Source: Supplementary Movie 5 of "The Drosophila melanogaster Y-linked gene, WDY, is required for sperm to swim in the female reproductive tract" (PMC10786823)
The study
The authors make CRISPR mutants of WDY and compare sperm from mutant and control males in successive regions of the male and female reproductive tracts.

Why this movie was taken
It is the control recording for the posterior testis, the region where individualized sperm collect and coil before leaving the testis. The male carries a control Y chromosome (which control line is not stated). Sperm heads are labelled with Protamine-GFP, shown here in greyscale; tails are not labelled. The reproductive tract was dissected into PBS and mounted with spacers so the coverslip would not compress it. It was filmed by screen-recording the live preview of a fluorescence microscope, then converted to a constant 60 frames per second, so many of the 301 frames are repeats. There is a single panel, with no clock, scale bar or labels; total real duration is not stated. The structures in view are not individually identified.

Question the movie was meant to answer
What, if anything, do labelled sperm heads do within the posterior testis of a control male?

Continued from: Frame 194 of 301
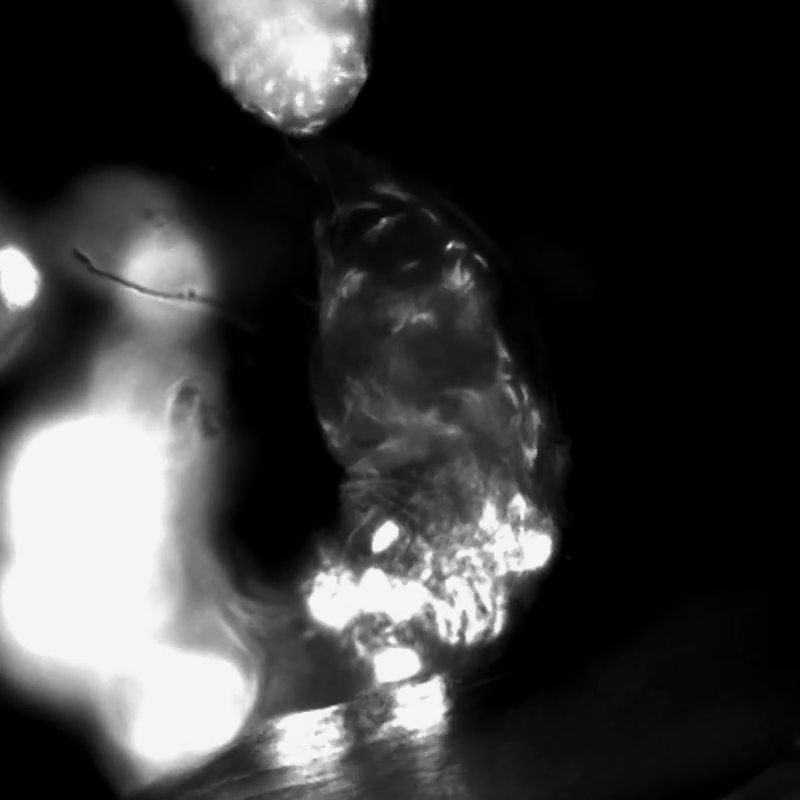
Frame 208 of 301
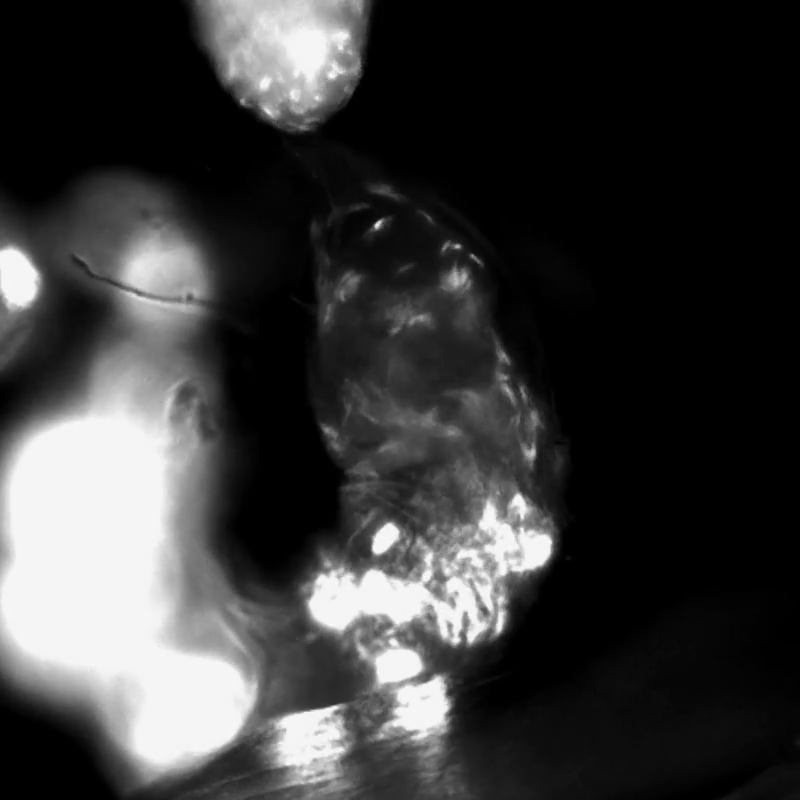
Heads at the tapered end keep turning and sliding. Below the apex, the line formed by two meeting heads gradually shortens into a compact bright spot, as if both were tipping toward the viewer. Tails could be swinging them, though a focus change could also foreshorten them. Above it, the level head continues to glide along the apical wall toward the inner margin. The slanted small head nearby tilts a little more, while the capped group on the outer margin changes outline, so neighbours still respond unequally.

The tapered end keeps edging toward the large out-of-focus body, and the dark filament drifts the same way. The neighbouring lobe narrows from both sides and its internal spots rearrange again, which fits another contraction of its wall. Shared motion of separate structures keeps fluid flow or tethering as plausible as sheath contraction for the sac's own slow shift.

The finger-like clusters hold their order, as anchored heads would. No head leaves the tapered end, and no repeated beat is resolved.

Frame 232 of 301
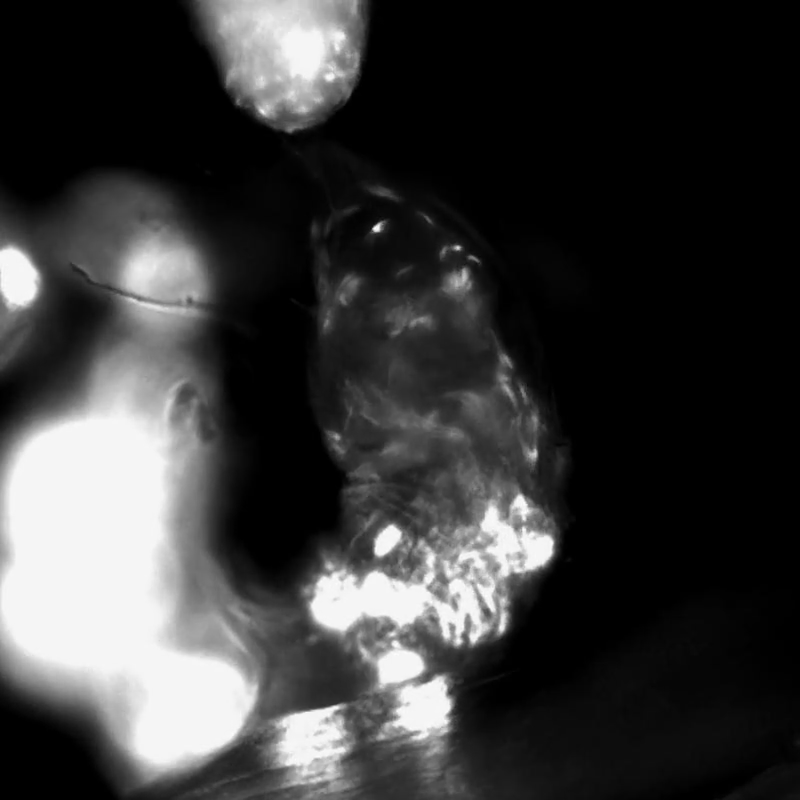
The sac rocks gently again, with its crowded end now easing back away from the large out-of-focus body, opposite to its earlier drift. The compact bright bodies and the unidentified band of tissue next to that end shift the same way, so they may be mechanically coupled. The neighbouring lobe reaches another narrow phase, its internal spots rearranging again, and the dark filament's free end moves in a different direction from the crowded end. Local sheath contraction, perhaps with some fluid flow, fits this better than stage drift.

At the tapered end, the gliding head slips further along the apical wall toward the inner margin and tilts to follow the wall's curve. By now it has moved more than its own length along that wall since it lay above the two meeting heads. The bright spot below it becomes slightly more compact and edges toward the crowded end, while an outer head in the capped group seems to lie flatter. The last two changes are small enough for tilt or focus to explain; the glide is not, because the sac's interior texture hardly moves. Its tail probably drives it, though local fluid flow could help. Most other marginal heads barely change.

The finger-like clusters ride along in register, as anchored heads would.

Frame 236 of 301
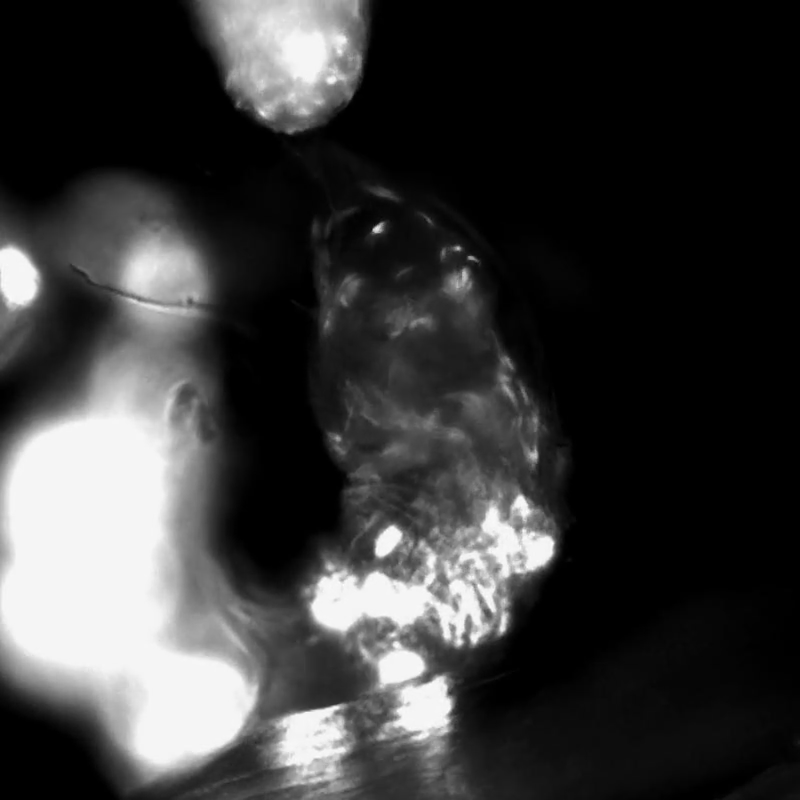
The sperm in the posterior testis do not visibly rearrange over these few frames. The bright head below the apex, the small tilted head beneath it, the capped group on the outer margin and the finger-like clusters all keep their places and angles. The neighbouring lobe's tip may edge very slightly, with its internal spots almost unchanged, but too little to read as a contraction.

This stillness says little about motility, because the interval is less than a tenth of a second of playback and probably includes repeated frames. It does fit the earlier picture, in which heads turn or bend gradually over tens of frames rather than flicking between neighbouring ones. Tails packed in a coiled mass could bend while barely moving their heads, so a pause in the heads is not evidence that the axonemes have stopped.

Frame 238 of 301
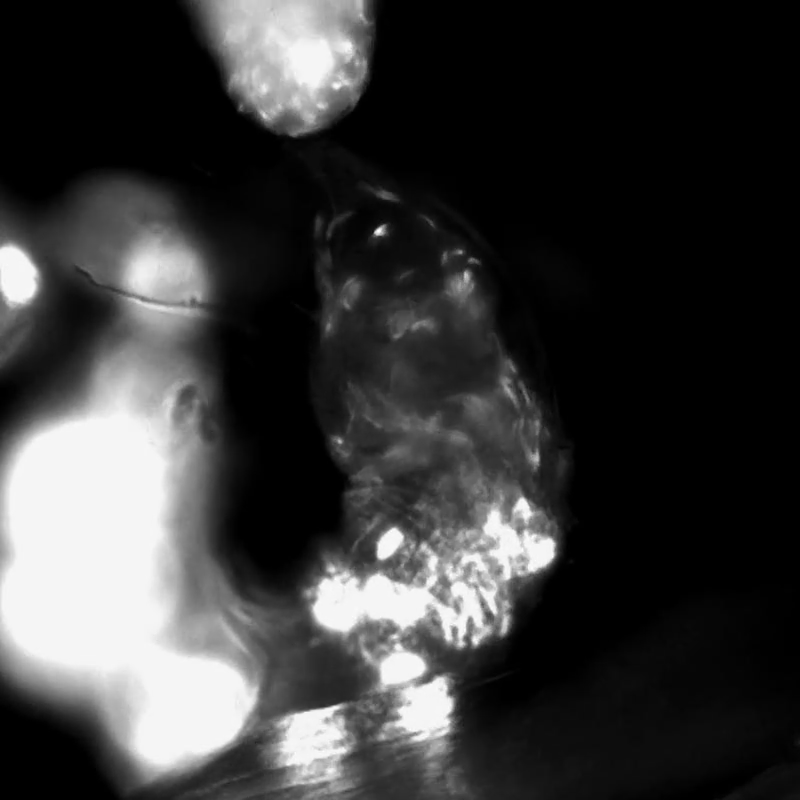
The whole tapered region and the neighbouring lobe move in one small step toward the outer margin and the crowded end. The lobe's tip moves a little more than the sac, and the lobe broadens slightly, carrying its brightest internal patch along. The sac's tapered end follows by nearly as much, its crowded end by somewhat less, and the dark filament shifts the same way, while the large out-of-focus body stays almost still. This graded motion again fits relaxation or contraction of the muscle sheath pulling along the tract, with fluid flow or tethering passing some of it on. The step looks abrupt because the preceding frame is effectively a repeat, so its real speed cannot be read.

The sperm heads are passengers here. The bright spot below the apex, the small tilted head, the capped group and the finger-like clusters all move with the sac and keep their spacing and angles, apart from slight softening that focus can explain. This interval adds no evidence for tail activity, nor any against it.

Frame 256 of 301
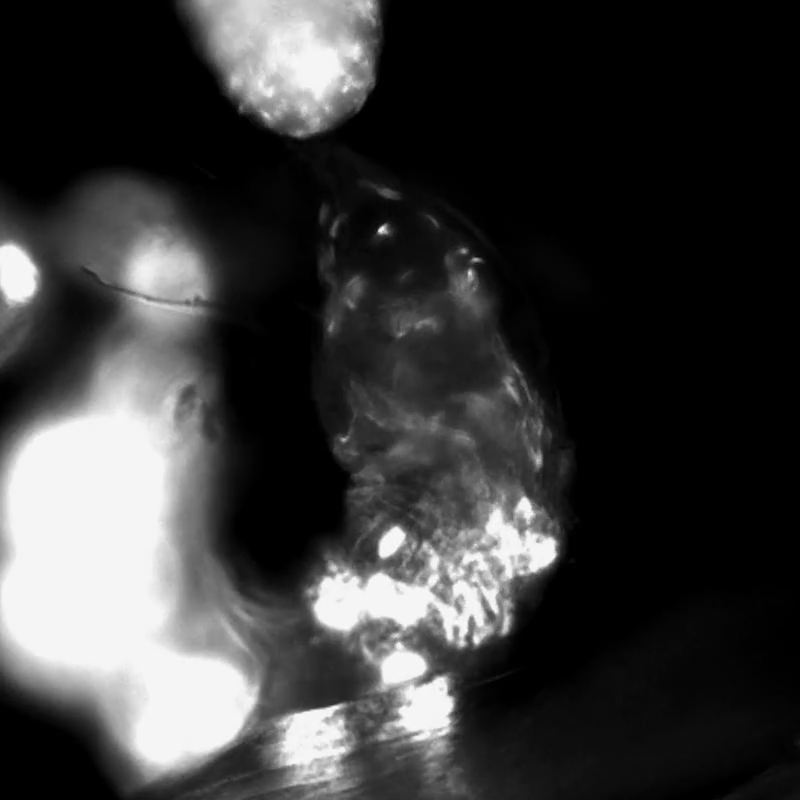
The neighbouring lobe broadens again, for the third time, with its bright interior patch spreading and the spots around it rearranging. Both its sides move outward, so this is a change of shape rather than a shift, which fits relaxation of its wall better than passive drift. The sac's tapered end moves toward the outer margin by a smaller amount, its crowded end barely moves and the out-of-focus body stays put. The dark filament's free end also shifts the same way, so fluid flow or tethering probably contributes.

Within that shared shift, the curved streak on the apical wall, probably the gliding head overlapping a dimmer one, shortens from its apical end and settles onto the inner margin. The bright spot below the apex becomes more compact and peaked. In the capped group, the diffuse lower patch resolves into a narrow, upright oval, and on the lower inner margin a bright head comes to form a hook with the thread beside it. Tails may be moving these heads, but tilt or refocusing could account for changes this small. The finger-like clusters remain in register, as anchored heads would, and no head leaves the tapered end.

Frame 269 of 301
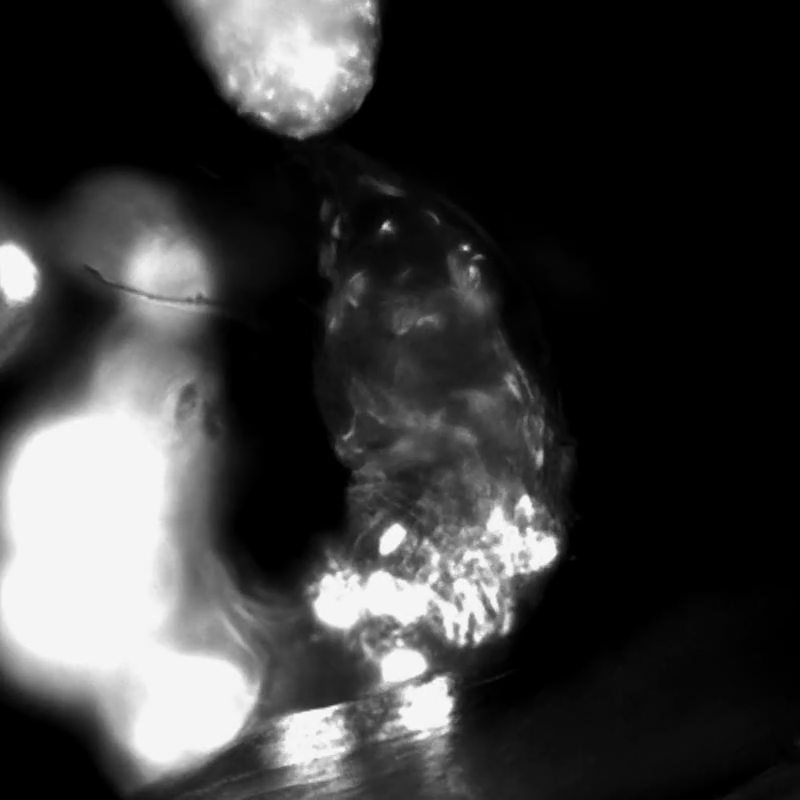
Movement of the sac dominates, and fluid flow or the sheath around it probably drives it. The neighbouring lobe stays near its broadest, widening only slightly further as its internal spots rearrange. The sac nudges toward the lobe, its tapered end more than its crowded end, while the large out-of-focus body stays put. This uneven movement again argues against stage drift. The lobe has now broadened three times with narrow phases between, which fits a slow, repeated contraction of its wall at roughly one and a half to two seconds of playback per cycle.

The heads mostly ride along. The bright spot below the apex becomes slightly more upright and pointed, one tip in the capped group sharpens to a small bright spot, and the streak that settled on the inner margin becomes more compact and upright. Tails could be turning these heads in place, but changes this slight could equally be tilt or focus. The finger-like clusters keep their order and spacing, as anchored heads would, and no head leaves the tapered end.

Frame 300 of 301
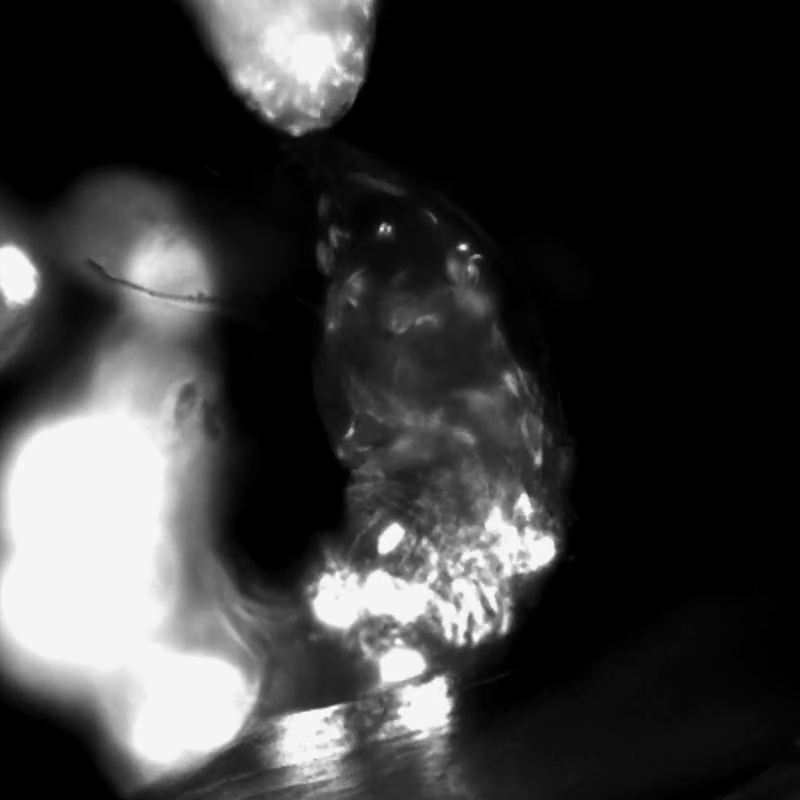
Heads at the tapered end keep reshaping, probably because their tails are pulling on them. On the inner margin, the upright streak goes to a hooked form with an arm reaching into the sac, starting about mid-interval and then persisting. The bright spot below the apex gradually broadens and ends as two adjacent points. That spot formed where two heads met, so the points are probably those two heads seen nearly end-on. In the capped group the tip brightens and the oval beneath it opens slightly.

The lobe draws back and narrows once more, by about an eighth, consistent with another muscle contraction, while the sac shifts only slightly. That small shift does not readily explain such unequal changes among neighbouring heads, though local tilt or refocusing still could.

The finger-like clusters stay in register to the end. Overall, this control testis shows heads near the exit turning, meeting and sliding slowly by about a head length or more, which suggests motility, alongside apparently anchored bundles. No fast travelling head and no beat is resolved.

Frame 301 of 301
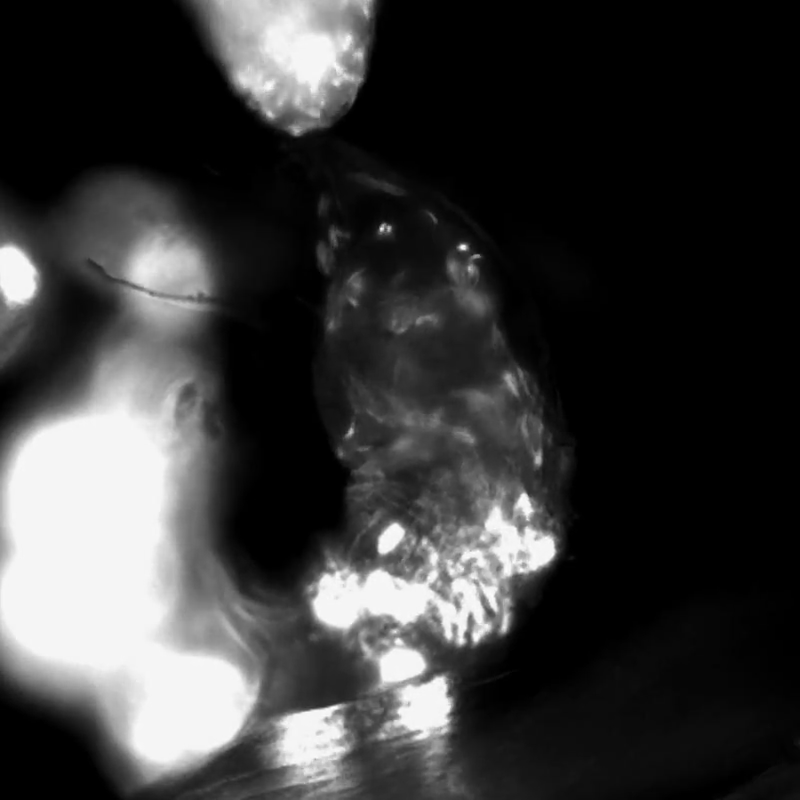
The sperm and surrounding tissue do not visibly change in this last step. The hooked heads on the inner margin, the paired bright points below the apex, the capped group and the finger-like clusters all keep their places and angles, and the neighbouring lobe is still too. One frame is about a sixtieth of a second of playback and is effectively a repeat, so this stillness does not mean that the axonemes or the sheath muscle have stopped.

The movie therefore ends with the earlier reading unchanged. Loosely held heads at the tapered end turned and slid slowly, some in opposite directions, which suggests that their unlabelled tails are active, while the bundled heads at the crowded end behaved as if anchored. Tissue movement and focus changes remain partial alternatives, and only comparison with the mutant recording could say whether WDY matters for this movement.

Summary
In the posterior testis, mature sperm wait as coiled cysts before leaving. Known from other work, head cyst cells hold the heads until sperm are pulled out tail first through the testicular duct (PMC6398457). Protamine-GFP shows only the heads, so tail activity must be inferred.

Two head populations behaved differently over about 5 s of playback (about 70 distinct images, real time unknown). Finger-like clusters at the crowded end kept their order from frame 1 to 301, as anchored heads would. Scattered heads at the tapered end, which a thin neck joins to the neighbouring lobe, turned, met and slid. One small head turned through about 100° by frame 160 (2.7 s), then glided along the apical wall by more than its own length by frame 232 (3.9 s). Two others approached from opposite sides, met near frame 190 (3.2 s) and formed a bright spot that ended as two points (5 s). A group on the outer margin became hooked by frame 89 (1.5 s), ring-like by 160 and capped by 194.

The lobe, probably the sperm-filled seminal vesicle, broadened and narrowed slowly, broadest near frames 68, 185 and 268 and narrowest near 133 and 225, so roughly every 1.4–2 s of playback. Contraction of its muscle sheath is the likely cause, and the sac was rocked gently meanwhile.

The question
The movie answers it largely. Loosely held heads near the exit change angle and place relative to their neighbours and to the sac's interior, while most bundled heads stay in register. Frames 1–160 (the turning head) and 120–232 (the meeting and gliding heads) show this best. Neighbours turned and moved in opposite directions, and two of them kept nearly the same visible length while turning, so rolling of the sac or refocusing cannot explain all of it. This suggests that tails of some control sperm are active in the posterior testis. It does not prove it: tails are invisible, fluid stirred by the contracting tract could move loose heads, and no head swims fast or leaves. Repeated frames and unknown real time prevent any beat frequency or true speed. Saturation hides individual heads in much of the crowded end. The movie alone says nothing about the effect of WDY.

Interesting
1. Heads move at the tapered end but not in the bundles. Release from head cyst cells may free heads to respond to their tails, or motility may start later in bundled sperm. The contrast is clear, its cause is not. Labelling tails (for example Don Juan-GFP) and cyst cells together would test this.

2. The lobe changes width in slow cycles while bright spots inside it rearrange. Wall contraction probably explains the width, and it happens in PBS, where testis muscle movement is known to be weaker than in richer media (PMC8689351). The spots may be sperm heads stirred by the contraction or by their own tails. Confidence is moderate for contraction, low for the spots. A muscle marker, fast confocal stacks and blocking contraction without affecting dynein would separate these.

3. Two heads converged and then stayed together as one bright spot, seen as two points at the end. They may be drawn together by entangled or jointly beating tails, or only overlap in projection. Confidence is low. High-speed three-dimensional imaging of sparsely labelled heads, with and without dynein inhibition, would test this.

